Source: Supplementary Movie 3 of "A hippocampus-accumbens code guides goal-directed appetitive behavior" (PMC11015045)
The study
The authors image the dorsal hippocampus (CA1/prosubiculum) of awake, head-fixed, food-restricted mice through a chronic window. The mice run on a treadmill belt and lick a spout in an unmarked zone for condensed milk. The authors compare neurons projecting to the nucleus accumbens with other hippocampal neurons.

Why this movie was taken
It is an example two-photon recording during licking. Thy1-GCaMP6s mice received AAVrg-Cre in the accumbens and Cre-dependent mCherry in the hippocampus. Left, green: GCaMP6s, a calcium sensor. Right, red: mCherry, a static marker of putative accumbens-projecting neurons. Images are motion-corrected, with a rolling average of 10 frames. Numbered outlines (0-11) mark neurons chosen by the authors; their deconvolved calcium traces are below, with normalised lick-spout signal (yellow) and reward delivery (purple). What orange and teal mean is not stated. The time axis runs from -10 to 10 s around a white line at 0, probably the current frame. Scale and playback speed are not given.

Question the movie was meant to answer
How, if at all, does calcium activity in the outlined neurons relate in time to licking and reward delivery?

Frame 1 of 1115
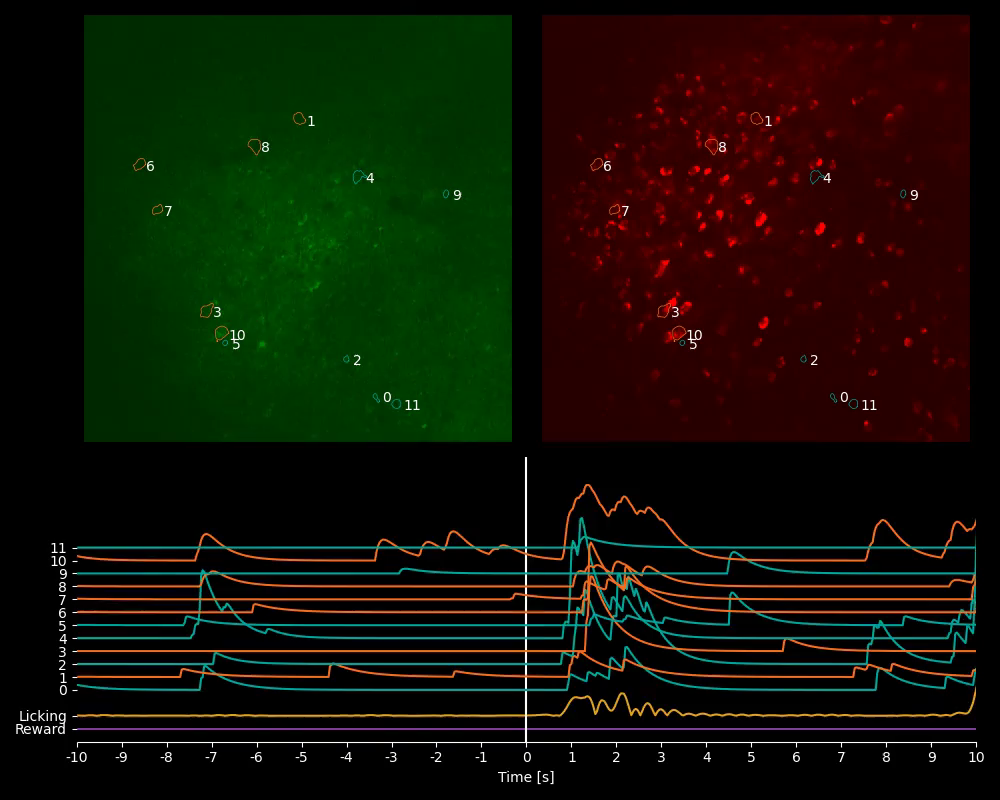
Pyramidal neurons of dorsal CA1/prosubiculum are filmed here; from other work, they carry information about place and context, and some send glutamatergic axons to the nucleus accumbens, where it can influence reward-seeking. AAVrg-Cre taken up by those axons travels back to the soma and switches on mCherry, marking putative projection neurons; unlabelled cells may simply have escaped infection. When a neuron fires, calcium enters through voltage-gated channels and GCaMP6s brightens, so an abrupt rise in a trace reports spiking, while its slow fall need not mean continued firing. Outlines 1, 3, 6, 7, 8 and 10 lie on or near mCherry-positive somata, whereas 0, 2, 4, 5, 9 and 11 appear to lack the marker, so the two sets probably represent the comparison.

At time 0 the mouse is not licking, no reward arrives, and most outlined neurons sit at baseline. Neuron 10 is decaying after several transients and neuron 7 after a small one. About 7 s earlier, several cells of both groups fired together without licking, so co-activation does not require it. The trace ahead shows many cells of both groups rising near 1 s, close to lick onset and with no reward, so milk delivery cannot be the trigger there; approach, expectation or movement could be.

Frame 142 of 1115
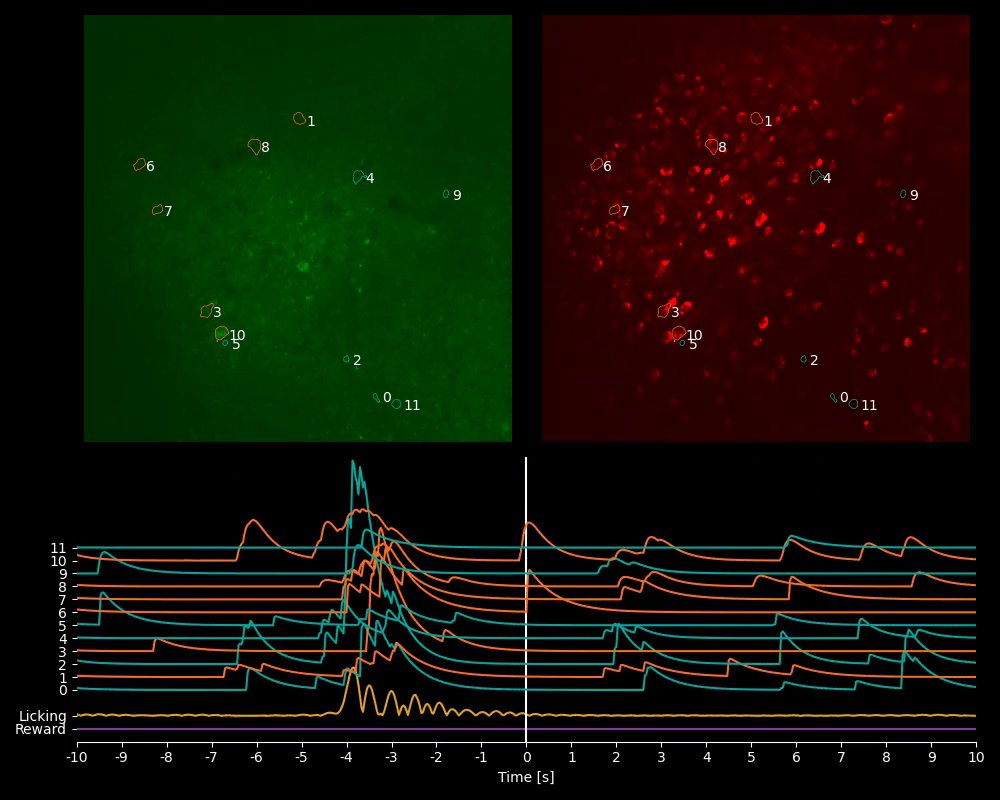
The outlined neurons have now passed through two lick bouts, about 9 s apart, and each recruited most of both groups into overlapping calcium transients. The reward trace stays flat, so milk delivery triggered neither burst.

In the second bout the population joins in sequence. Neurons 0, 1, 2 and 10 have a smaller, separate event about 2 s before the main lick deflection. Neurons 10, 2 and 8 then rise again just ahead of it, and several mCherry-positive cells, including 3 and 6, peak only once licking is under way. Signals rising before the tongue reaches the spout cannot be feedback from licking; they may reflect approach, slowing or expectation, but running and position are not shown. Most transients then decay while weaker licking continues, suggesting firing is concentrated near bout onset.

Neurons 6 and 10, both mCherry-positive, now fire together without licking, and earlier 5 and 9, apparently unmarked, did the same. Licking is therefore associated with broad recruitment but is not required for activity.

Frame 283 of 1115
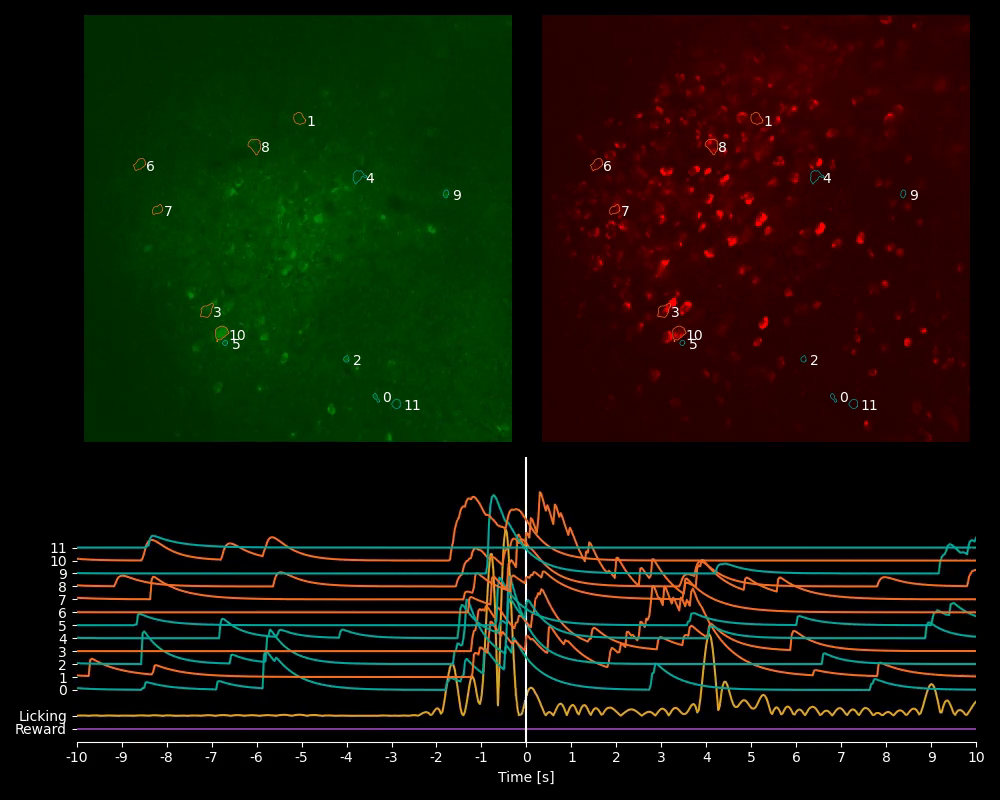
A third lick bout, after roughly 10 s of near silence on the spout, has again recruited both groups. GCaMP6s brightens in neuron 10 and in many somata without outlines, so the response extends beyond the selected cells. Recruitment is selective, though: neuron 11 stays flat here, although it fired about 7 s before the bout, alongside several others.

Between bouts, small groups fire briefly; most then fall quiet for about 3 s until licking resumes. This time weak spout deflections appear slightly before neurons 0, 10, 8 and 4 rise, and neuron 9 follows nearly a second later. Activity therefore does not always lead licking, and contact or tongue movement could contribute; smoothing makes their exact order uncertain.

The trace ahead qualifies my earlier claim of onset-limited firing: several putative accumbens-projecting cells show repeated new rises during weaker licking, while most unmarked cells decay. This suggests more sustained projection-cell output, perhaps supporting continued reward-seeking. Reward remains flat.

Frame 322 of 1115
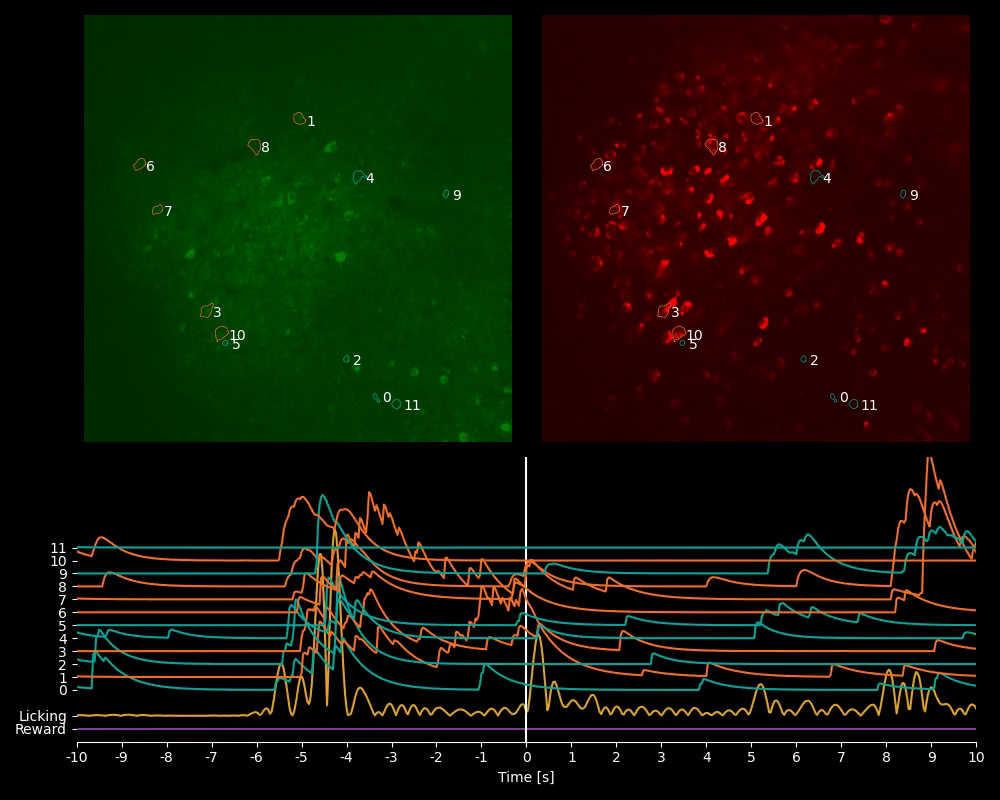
The network has moved from broad recruitment at bout onset to a smaller, changing set of active cells while the spout signal stays low and rhythmic. mCherry-positive 6 stays high through repeated but shrinking rises, 1 climbs in steps over about 2 s, and 3 adds a rise about 1 s ago, so these cells must keep firing to add calcium while it is cleared. Neurons 7, 8 and 10 relax smoothly and 10's soma dims, so my suggestion of sustained projection-cell output applies only to a subset.

About 0.4 s ago the marked cells fire together: 7 and 8 leave baseline almost at once, 6 and 3 add steps, and unmarked 5 follows within about 0.2 s. Other unmarked cells stay quiet, apart from 0, which fires once about 1.1 s ago. Somata without outlines brighten, notably beyond neurons 0, 2 and 11, so activity passes to other cells rather than stopping.

This joint event comes just before the strong spout deflection now starting. It could reflect expectation, approach or renewed lick drive, but the spout signal never went quiet, so it cannot be called purely anticipatory. Reward stays flat.

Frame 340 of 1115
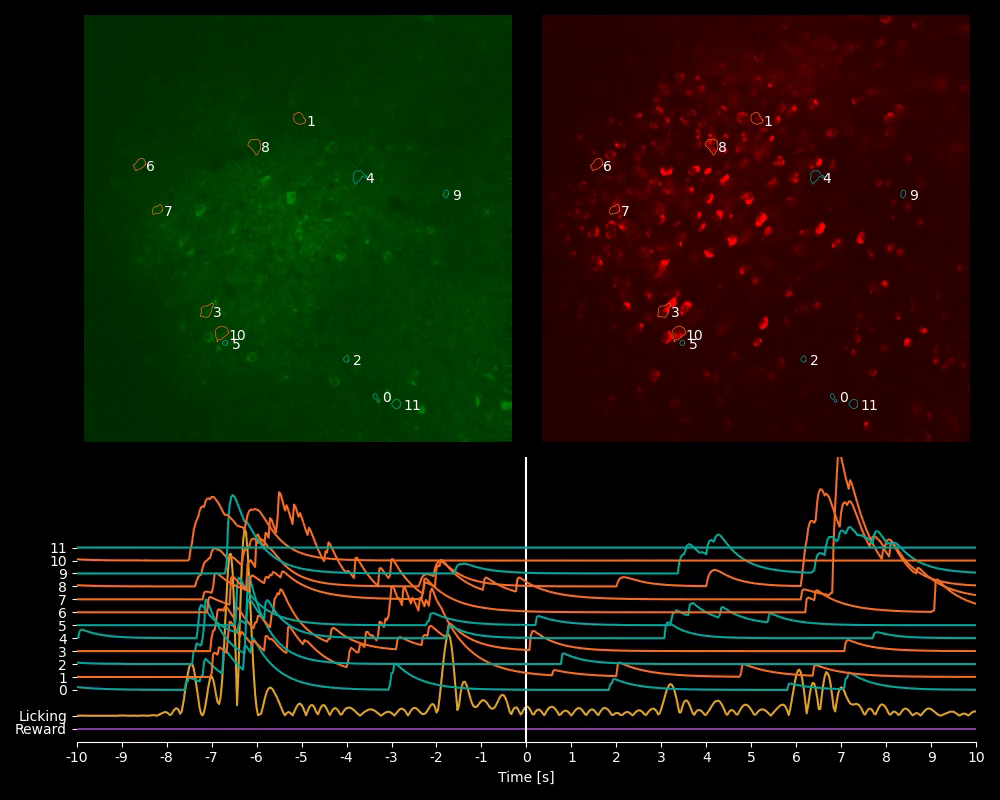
The strong spout deflection that was starting in the last frame passes without broad recruitment, and the outlined neurons are now relaxing. The mCherry-positive cells reach their peaks about 0.2-0.5 s before its maximum, which came about 1.6 s ago, then decline. Neurons 1, 6 and 8 fall along smooth curves, as expected when spiking largely stops and calcium is cleared. Neuron 7 adds two small rises as it decays, the second just now.

Among unmarked cells, neuron 4 gives a small transient near the peak of that lick and 9 another at its end, while 0, 2 and 11 do not respond. Neuron 10, prominent at bout onset, stays flat too. A strong contact is therefore not enough to recruit the population; approach or entry into a bout could matter more, but position and running are not shown.

Beyond neuron 11 some somata dim and others brighten, and an unoutlined soma left of neuron 4 brightens, so the active set is still changing. The spout signal stays low and rhythmic without reward, and sustained firing in the marked subset has largely ended.

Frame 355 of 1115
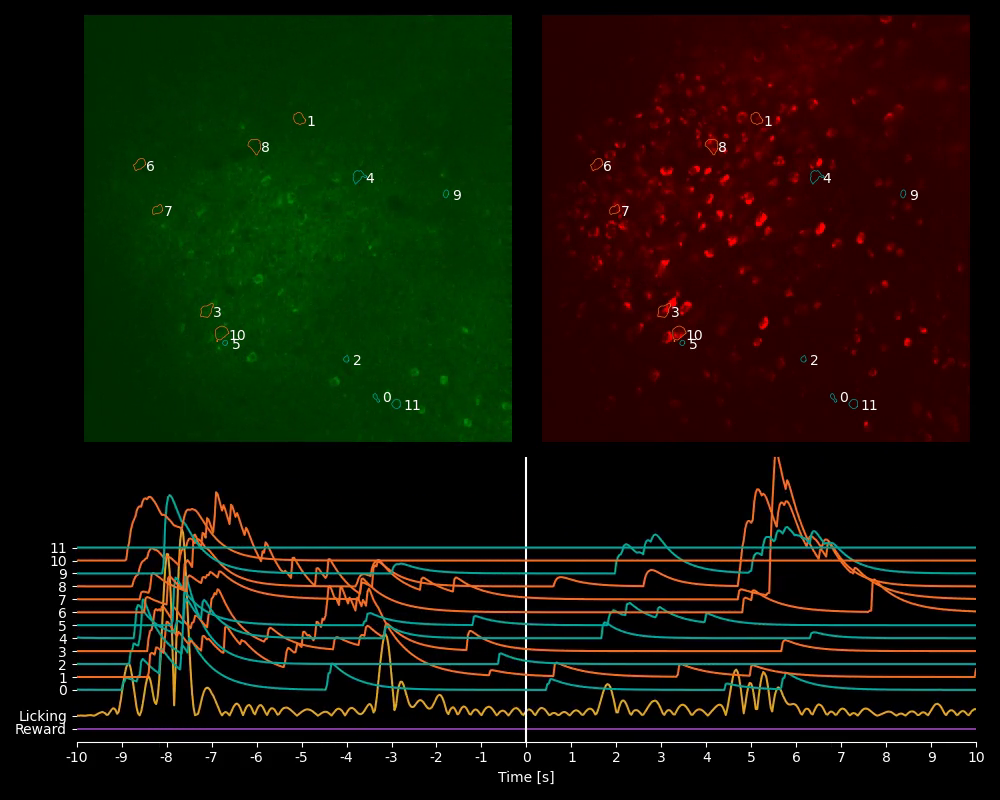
The hippocampal network has settled into sparse, scattered firing while the mouse keeps making weak spout contacts. Over about 1.4 s, neurons 3 and 5 rise close together, followed by 1, with only a small step, and then 2. Each gives one brief rise and begins to decay, so these mCherry-positive and unmarked cells probably fire short spike groups rather than a shared burst. Neurons 6 and 8 return toward baseline without new rises, which supports the earlier reading that sustained firing in the marked subset has ended.

Outside the outlines, the soma left of neuron 4 dims while others brighten, including one between neurons 3 and 2 and one to the right of 11. The active set is therefore still turning over, perhaps with changing position or ongoing background activity; neither can be tested here.

The trace ahead shows a moderate lick at about 1.8 s accompanied mainly by unmarked 4, 5 and 9, unlike the last strong lick, so similar contacts may engage different cells. Reward remains flat.

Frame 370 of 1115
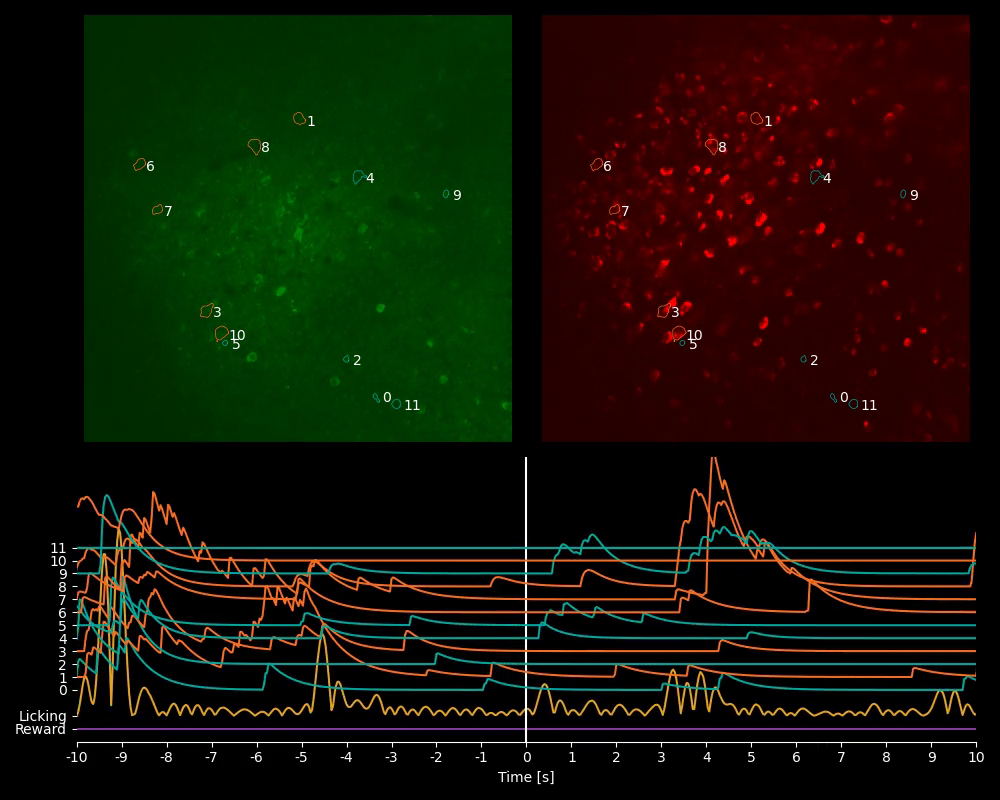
The outlined neurons remain sparsely active, but unoutlined cells at the centre of the field are becoming more active, so "settled" in my last note applies only to the chosen cells. About 1 s ago, unmarked neuron 0 gives a small calcium transient, followed within roughly 0.2 s by mCherry-positive 1 and 8. Each makes one rise and relaxes, so this is probably a brief spike group crossing both groups rather than renewed sustained projection-cell output. It falls during weak spout contact, with no strong lick or reward.

GCaMP6s meanwhile brightens in a central soma and the tissue around it, and in somata right of 3 and above 2. mCherry stays steady, which favours calcium entry over a focus shift; the diffuse part probably includes dendrites and axons.

A moderate lick is just beginning. The central rise precedes it and could reflect preparation, position or ongoing background activity. A larger lick bout about 3 s ahead recruits several marked cells strongly, but not 10.

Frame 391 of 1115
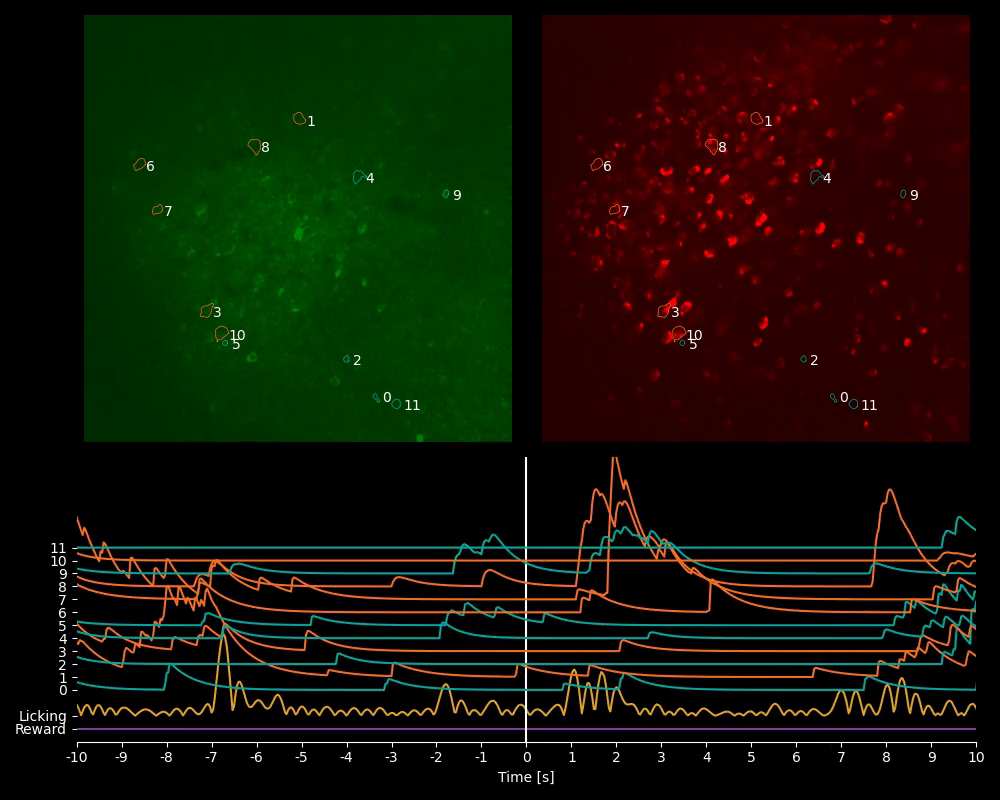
The moderate lick recruits mainly unmarked neurons, in a loose sequence rather than a shared burst. Neuron 4 rises as the spout signal climbs about 1.9 s ago, 5 follows around the lick peak, and 9 about 0.2 s later. Neuron 4 simply decays, but 5 and 9 climb in steps, so they probably fire repeatedly during the weaker contacts that follow. This corrects my earlier contrast: sustained firing is not peculiar to putative projection cells. Among marked cells, 8 fires about 0.8 s after the lick and 1 gives a small step just now, too late to look lick-locked.

The central soma stays bright while several neighbours brighten, and a soma near the edge of the field below 11 becomes active, while the one above 2 dims. With mCherry steady, this is probably turnover of firing cells.

The outlined marked cells show no broad build-up yet, although the trace ahead has several rising about 1.1 s from now, close to the next bout's first strong lick. Reward stays flat.

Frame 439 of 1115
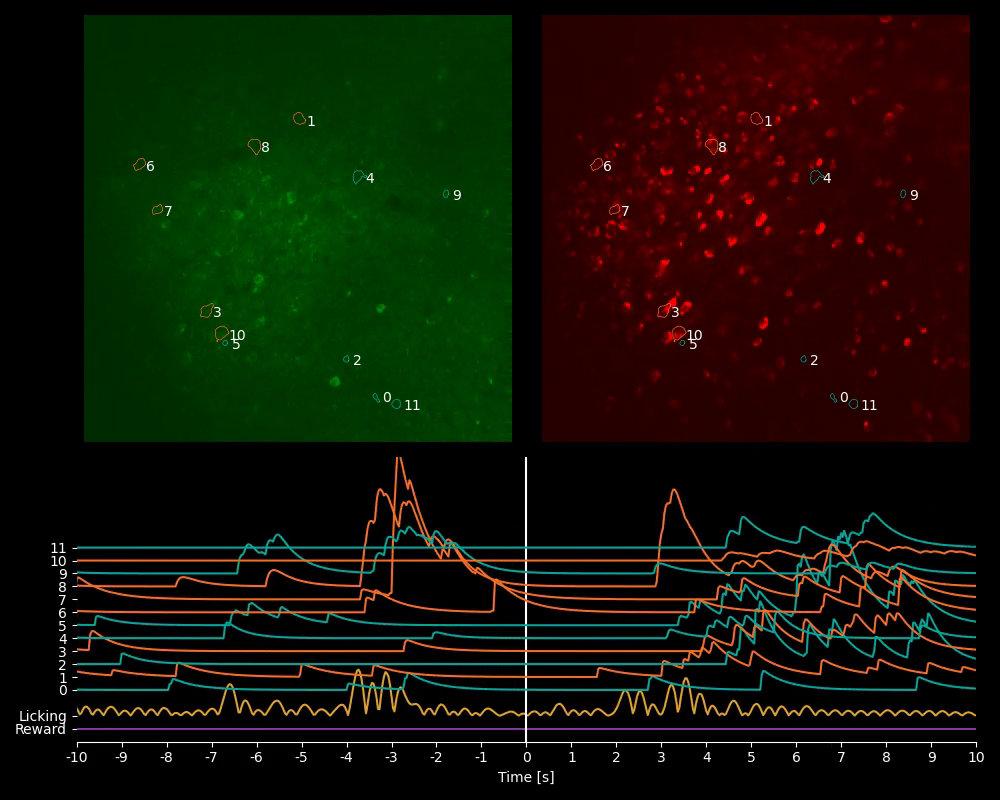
A short bout of four or five strong licks drives a large response in only a few neurons, led by the marked cells. Neuron 8 rises steeply around the first strong lick, about 3.7 s ago, and the other very large transient, probably 7 although the traces cross, surges about 0.7 s later, mid-bout. Unmarked 9 climbs in steps, so it keeps firing until just after the bout. Neuron 0 gives small rises at the bout's start and end, while 1 and 3 add only small ones and 2, 10 and 11 stay flat. This supports selective recruitment, but the large rises accompany licking rather than clearly preceding it.

The big transients then decay as contacts weaken. Neuron 6, only modestly active in the bout, jumps alone about 0.7 s ago, so its stronger event is not tied to a strong lick. The central soma dims while somata left of and above 2 brighten, with mCherry steady, consistent with continuing turnover. Reward remains flat; position or expectation could contribute.

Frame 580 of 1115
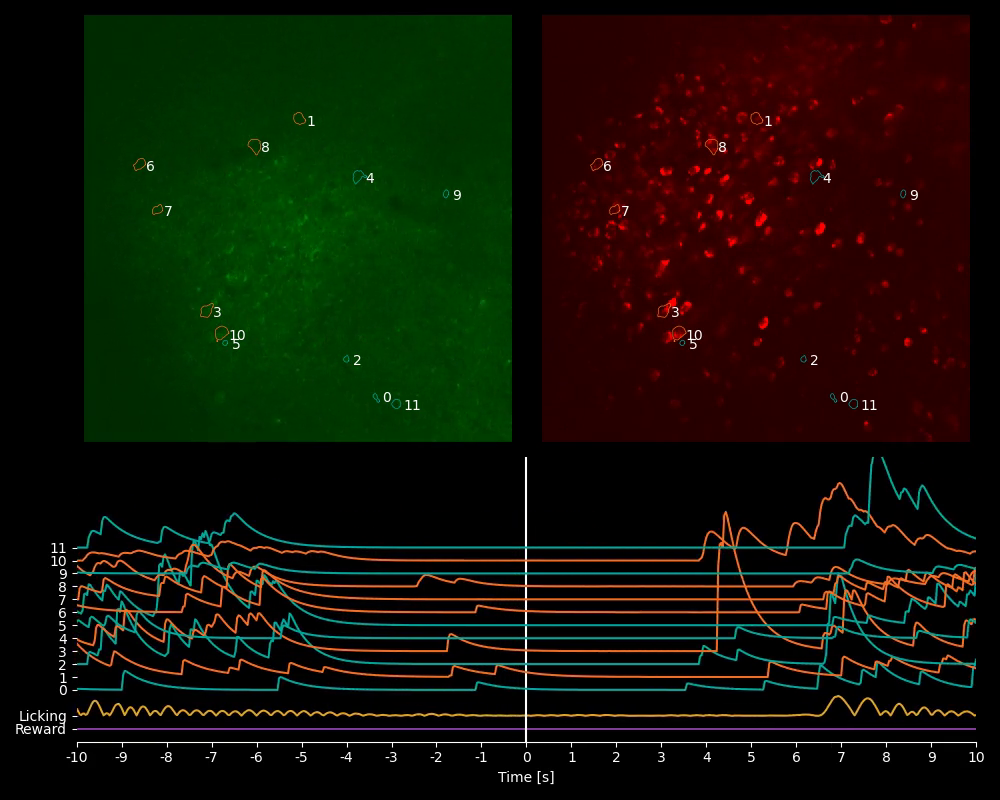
The hippocampal network has passed from broad, repeated firing to near quiet as licking stopped. Neuron 8 surges between two groups of strong licks, but recruitment then spreads to both marked and unmarked cells and continues for about 4-5 s after the strongest contacts, while weak rhythmic licking persists. Many cells climb in steps, so they fire repeatedly; 11, silent in the last bout, produces several transients, and 10 stays modestly raised. Recruitment can therefore build after bout entry, weakening my emphasis on onset, and sustained firing is shared by both groups.

As weak contacts fade, most cells stop spiking, their calcium clears and GCaMP6s somata dim while mCherry holds steady. With the spout silent, marked 8, 3, 1 and 6 and unmarked 0 still fire briefly, so sparse activity needs no licking.

The trace ahead shows 10, 2 and then a large surge in 3 more than 2 s before licking resumes, favouring approach, expectation or position over contact feedback for these cells. Reward stays flat.

